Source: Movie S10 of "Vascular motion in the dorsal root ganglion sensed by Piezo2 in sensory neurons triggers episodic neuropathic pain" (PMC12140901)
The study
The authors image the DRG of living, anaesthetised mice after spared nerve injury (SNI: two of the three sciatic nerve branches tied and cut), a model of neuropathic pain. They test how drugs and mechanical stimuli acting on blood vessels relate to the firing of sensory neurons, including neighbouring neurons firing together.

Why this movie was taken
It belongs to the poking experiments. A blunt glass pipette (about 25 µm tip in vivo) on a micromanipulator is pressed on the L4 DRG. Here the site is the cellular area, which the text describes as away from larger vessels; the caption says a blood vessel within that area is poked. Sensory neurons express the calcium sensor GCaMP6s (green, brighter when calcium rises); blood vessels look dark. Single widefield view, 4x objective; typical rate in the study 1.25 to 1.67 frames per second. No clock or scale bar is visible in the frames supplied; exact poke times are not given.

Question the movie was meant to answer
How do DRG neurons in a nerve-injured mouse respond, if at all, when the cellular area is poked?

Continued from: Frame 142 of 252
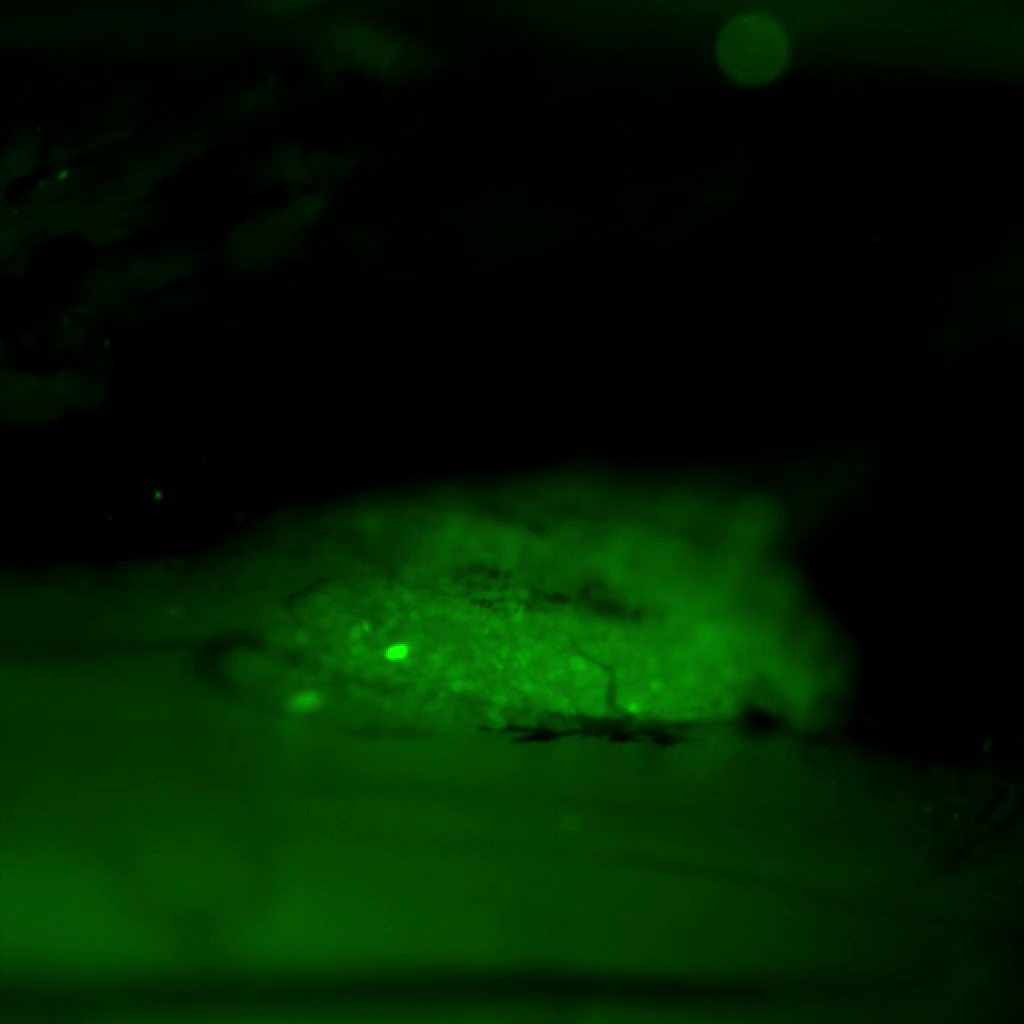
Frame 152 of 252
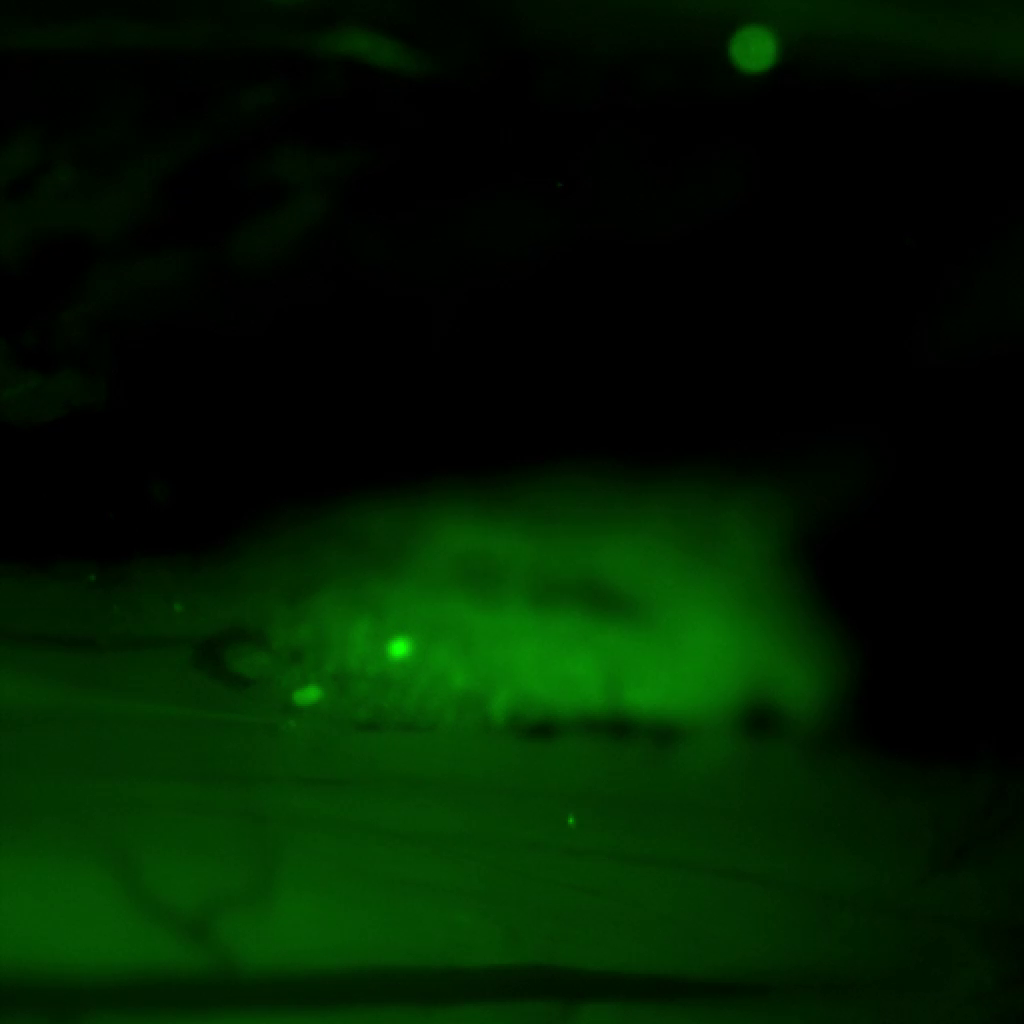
A few neurons fire briefly before the plane of focus drops away from them. The soma near the dark vessel flashes for about four frames, and the small soma on the tip side of the persistently bright neuron brightens over the same few frames, while the tissue lies still and the focus is steady. The pipette is not visibly pressing at this time, so these are probably spontaneous. This near coincidence between two distant cells could hint at shared drive, but it is too little to show it.

Within about two frames the cellular area then blurs, while the edge cell, the axon bundle and a branching vessel on it sharpen together. Structures well outside the ganglion refocus too, so the whole preparation has moved along the optical axis, or the objective was refocused. The pipette now comes into view as a sharp, tapered shaft, its end lying beside the edge cell, which places it where that cell first lit up.

The edge cell looks crisper mainly because it is in focus, so this is not evidence of new calcium entry. The blur could now hide weak responses in single neurons, although no broad brightening accompanies it.

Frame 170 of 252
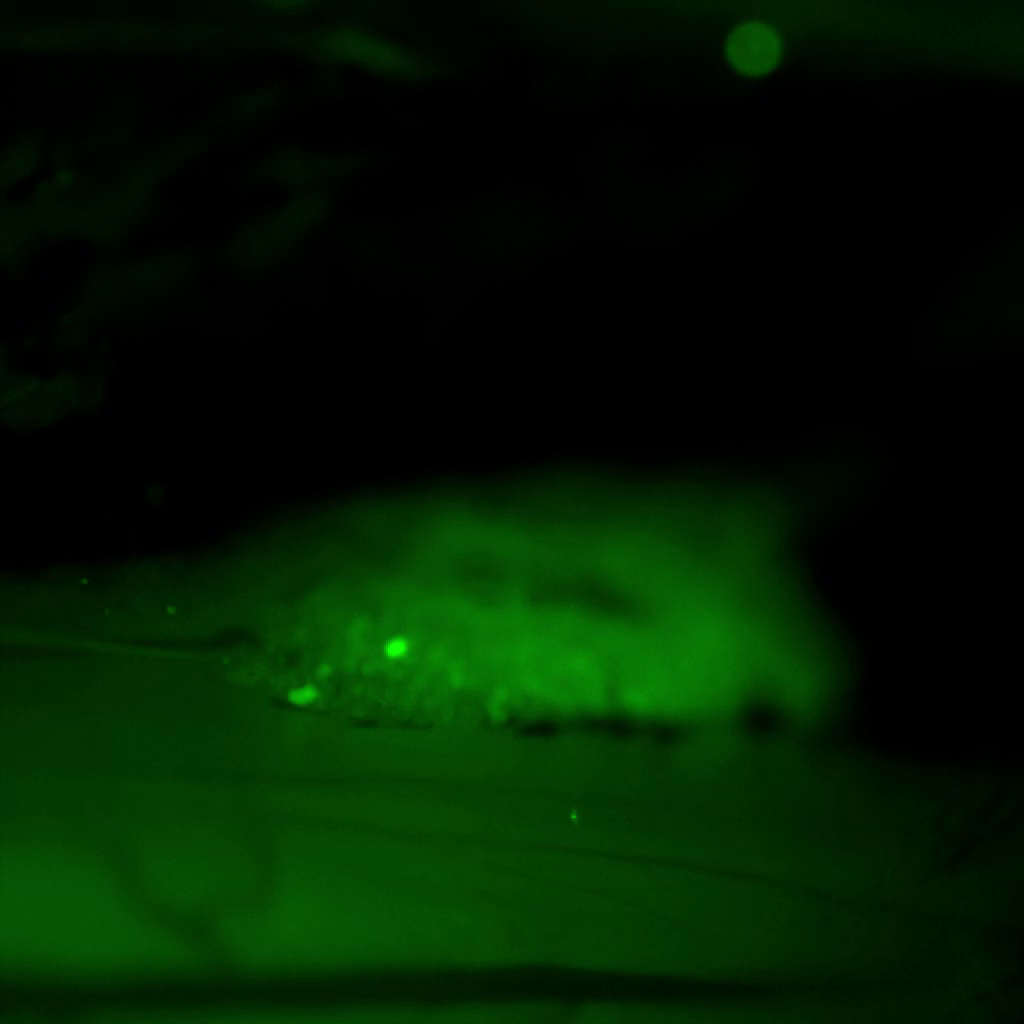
The pipette changes target and touches the ganglion's narrow tip, and a small neuron near there brightens as it does so. After a few seconds the sharp tapered shaft sweeps away from the edge cell, across the nerve side, to the narrow tip, taking about six frames (4 to 5 s at the study's usual rate). Because it crosses fixed tissue, it is the glass tool rather than a fold or root. The edge cell keeps its signal after the tip has left, so its high calcium no longer depends on contact.

Within about three frames near the end, many somata around the two bright cells sharpen together as the focal plane rises, which explains most of the apparent brightening. The cellular area is also drawn slightly toward the narrow tip, a sign of renewed pressure.

One small soma between the edge cell and the persistently bright neuron stands out in the last few frames, after the main sharpening and just as the tissue moves. It is a candidate for a poke-evoked response, though the tissue is still changing depth. The two bright cells remain high, and there is still no clear cluster.

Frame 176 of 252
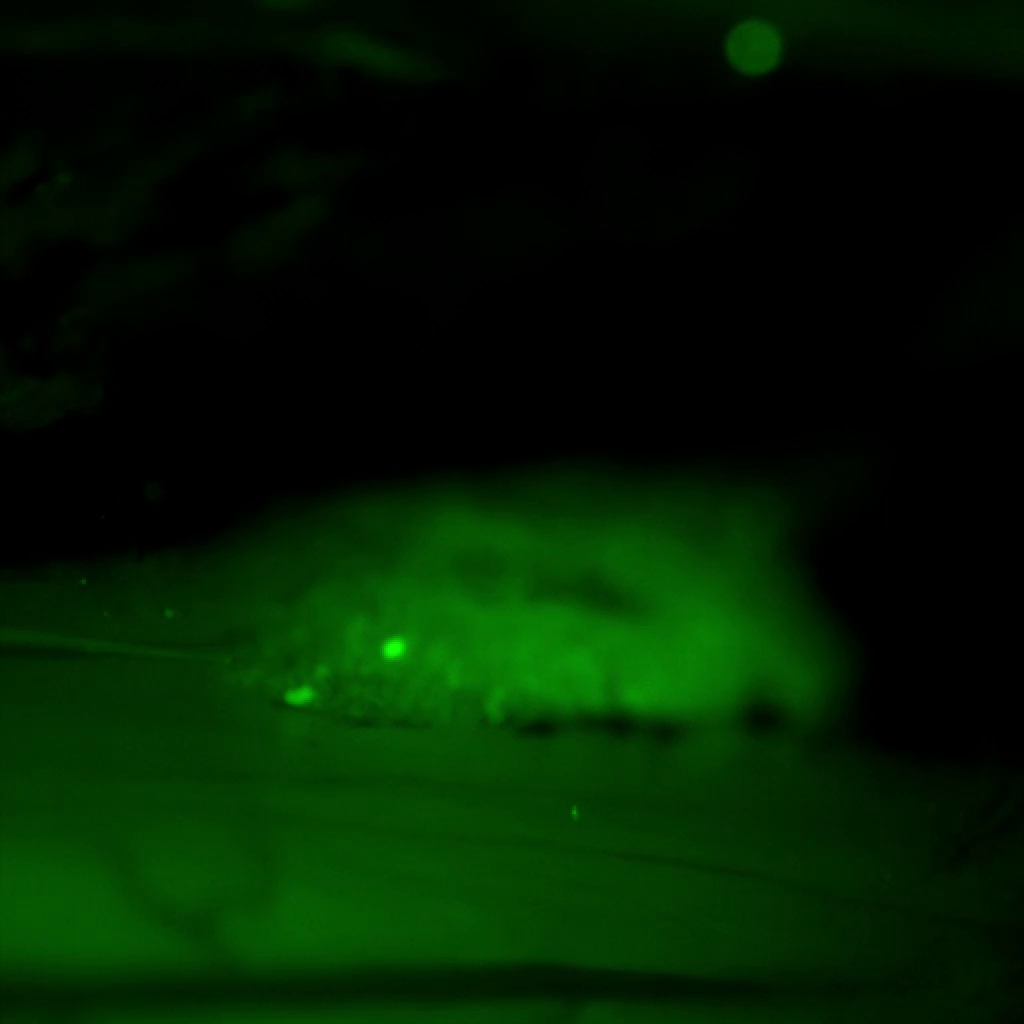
The small neuron between the two bright cells probably finishes one brief calcium transient while the pipette stays on the ganglion's narrow tip. It loses more than half its contrast within about four frames (2.5 to 3 s at the study's usual rate), a speed that suits GCaMP6s after a short burst. The somata around it soften slightly in the same time, so depth contributes, but they lose much less than this cell does. Its brightening on contact followed by decay supports a local mechanical response, without proving one, and it looks slightly brighter again in the last frame.

The cellular area is drawn a little further toward the tip in the last frames, so the pipette is probably pressing harder. The dark crescent at the ganglion's tip goes on fading as that tissue is reshaped.

The two bright cells keep their signals, consistent with a sustained calcium state or strong sensor expression rather than a brief evoked burst. The other somata show no response that can be separated from the soft focus, so no group has been recruited.

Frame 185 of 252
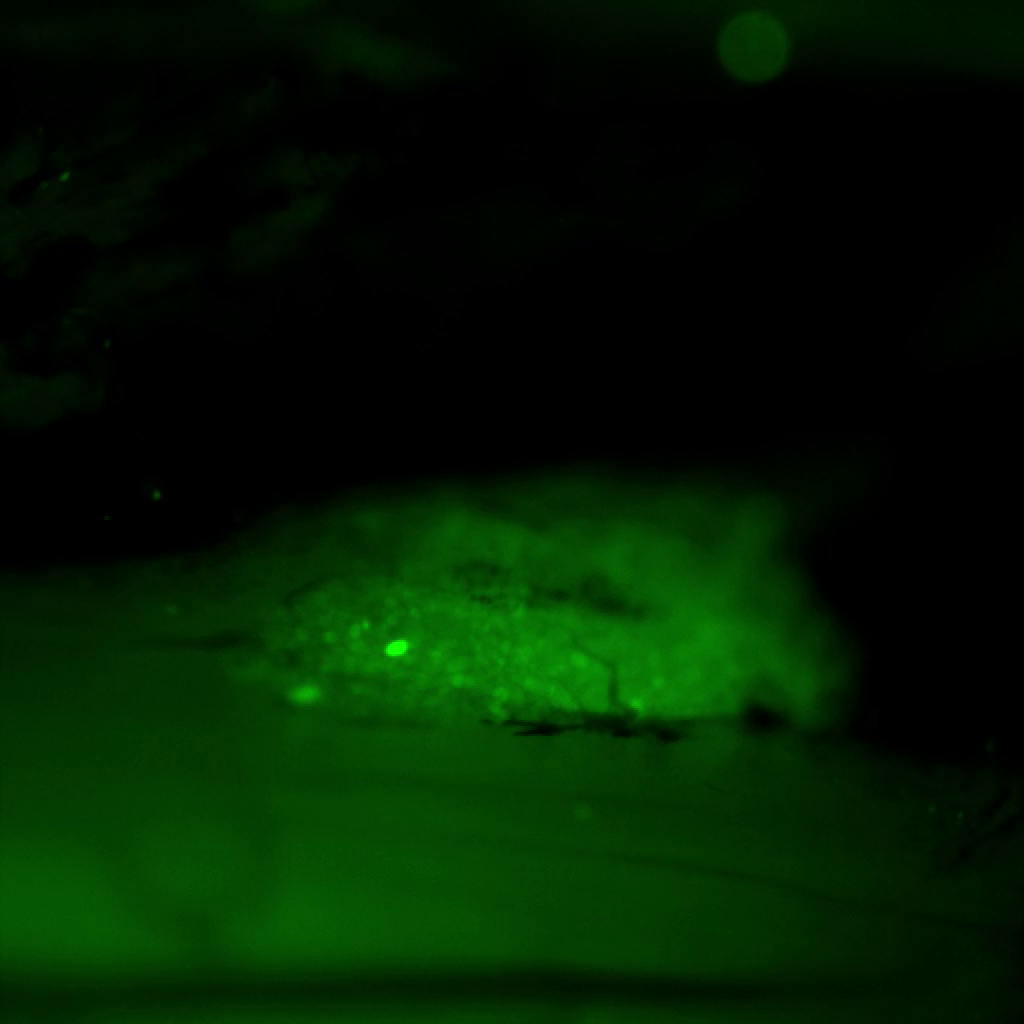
Small neurons near the pipette fire briefly, and one of them does so as the pressure comes off. Within one frame many somata across the cellular area sharpen together with the dark vessels along the margin, so the focal plane has moved up onto the bulging ganglion and most cells come into view at rest. The soma between the two bright cells is bright at that moment and then fades over about three to five frames (2 to 4 s at the study's usual rate), although its neighbours stay sharp. That is the decay of a calcium signal, probably a second transient during this contact.

Once it has faded, another small soma on the tip side of the persistently bright neuron lights up within about two frames and remains bright at the end. The cellular area is by then sliding back from the narrow tip, as expected if the pipette is lifting. Release could have triggered this cell, but its earlier transients came without any such movement, so spontaneous firing is at least as likely.

The other somata stay nearly flat, differing mainly in resting calcium or sensor level. The persistently bright neuron recruits no cluster.

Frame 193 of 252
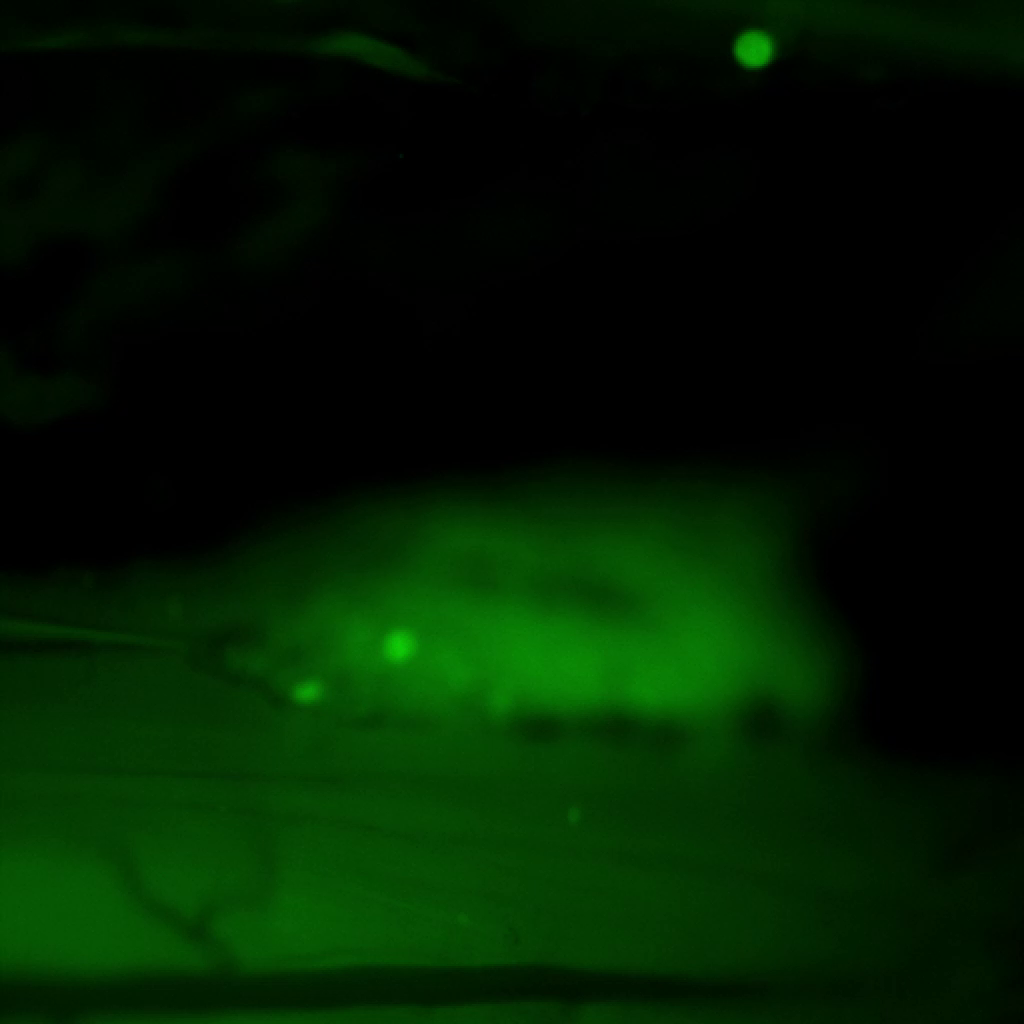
The small neuron that had just fired settles back, the pipette lifts away, and the bulging cellular area slips out of focus. The soma on the tip side of the persistently bright neuron loses its extra signal within two or three frames, while the cells around it are still sharp, which completes a brief calcium transient. The tissue finishes returning to its rest position in the same frames.

Over about four frames (roughly 2.5 to 3 s at the study's usual rate) the somata then merge into a smooth glow and the bright neuron swells into a paler disc, while the edge cell and the branching vessel on the nerve sharpen. Its dimming is spread light rather than falling calcium: the light summed over the enlarged disc stays within about a tenth of its earlier value.

The pipette's tapered shaft comes into focus beside the nerve and starts to slide across the fibre band just short of the ganglion's narrow tip, with no sign that it is pressing. The glow stays nearly flat once the tissue settles, which argues against a large group response; weak firing in single somata could now go unseen.

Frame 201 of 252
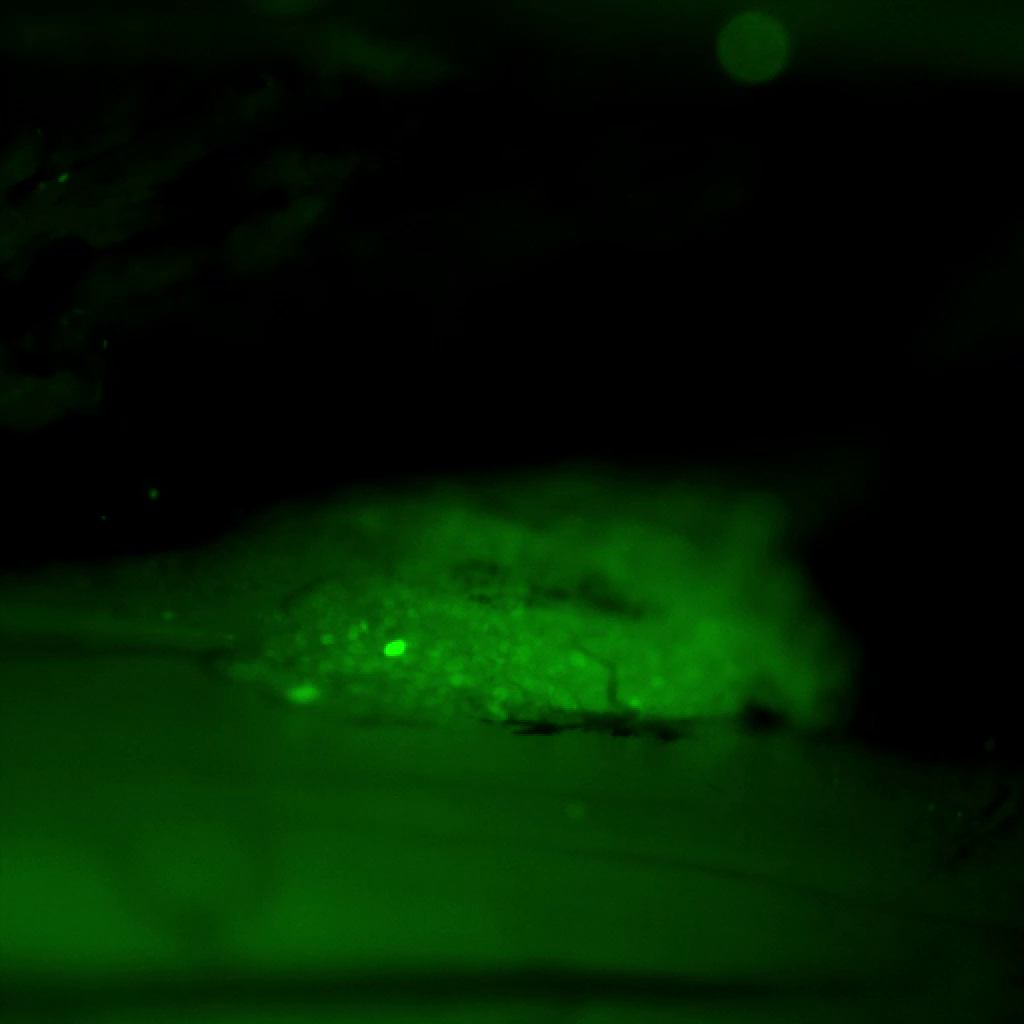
The neurons return to view with the bright cell's calcium unchanged, and one small neuron fires as the pipette presses again. Over about three frames (roughly 2 s at the study's usual rate) the persistently bright neuron condenses from a pale disc to a compact soma, while the cells around it and the small vessel branch sharpen together and the edge cell and nerve vessel blur. Its earlier paling was therefore loss of focus.

Meanwhile the pipette's shaft slides across the fibre band, comes to rest at the narrow tip and becomes a broad pale band as it leaves the focal plane. The cellular area is drawn toward it over the last frames, so pressure has probably resumed.

In the last two frames a small soma on the tip side of the bright neuron brightens sharply, after its neighbours have already come into focus, so this is a calcium rise and not just sharpening. It follows the renewed pressure by about 2 to 3 s, but this cell has also fired without contact. The soma near the dark vessel brightens briefly as well. Other somata appear with the refocusing and stay at rest, with no coupled cluster.

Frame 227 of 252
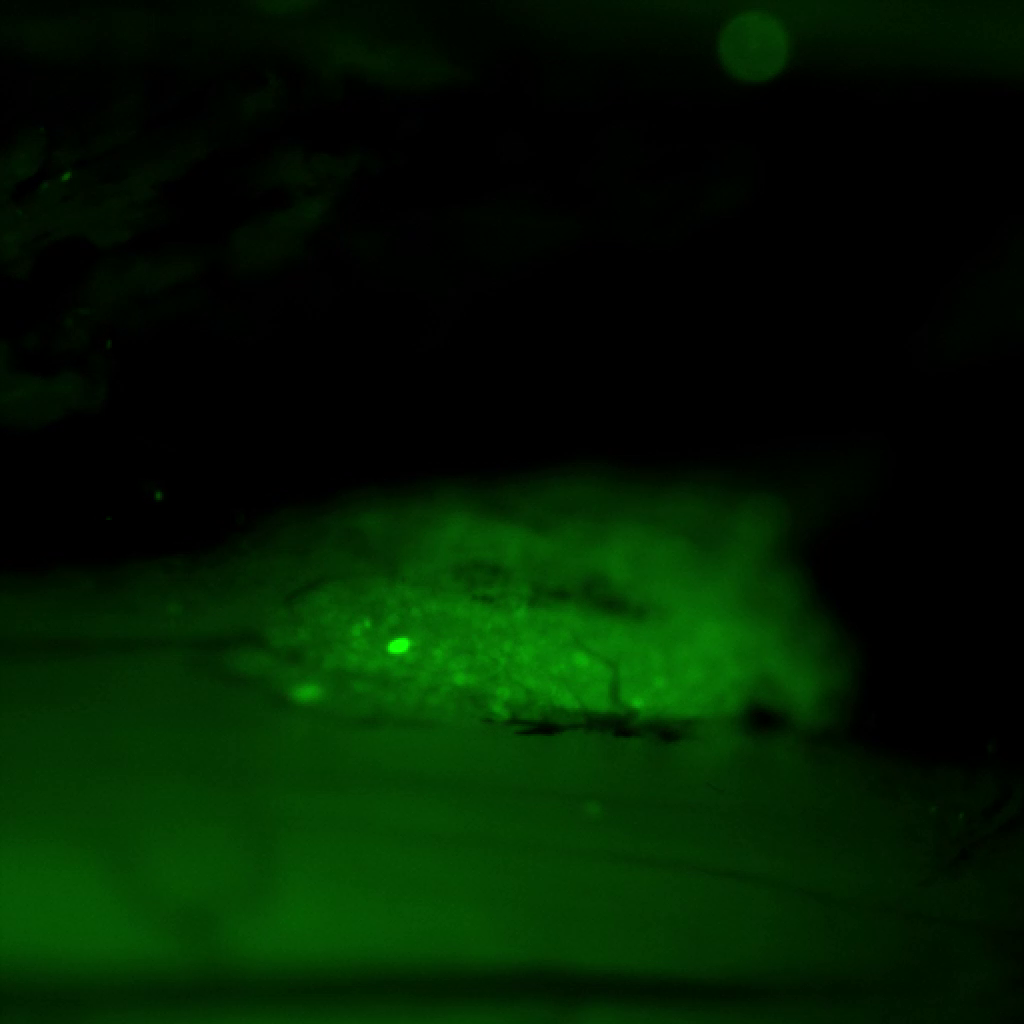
One small neuron fires again and again while the pipette holds its place at the ganglion's narrow tip. The soma on the tip side of the persistently bright neuron rises and falls three times, its peaks separated by about 8 or 9 frames (5 to 7 s at the study's usual rate). Its neighbours and the vessel branch stay sharp and nearly flat, so these are true calcium transients. The first two come while the tissue holds still; only the last accompanies a further small pull toward the tip. This rhythm fits an afferent firing bursts by itself, perhaps modulated by pressure.

During that last pull, the soma between the two bright cells also stands out modestly for a few frames. Renewed pressure may have excited it, although the same movement could bring it into better focus. Two cells active near the pipette are not yet a cluster, and the middle somata do not join.

The pipette then lifts: its shaft and the fine line beside it blur, and the cellular area slides back over about four frames. The small somata on the tip side stand out less, partly because their transients end and partly because the tip changes depth. The persistently bright neuron and edge cell keep their signals throughout.

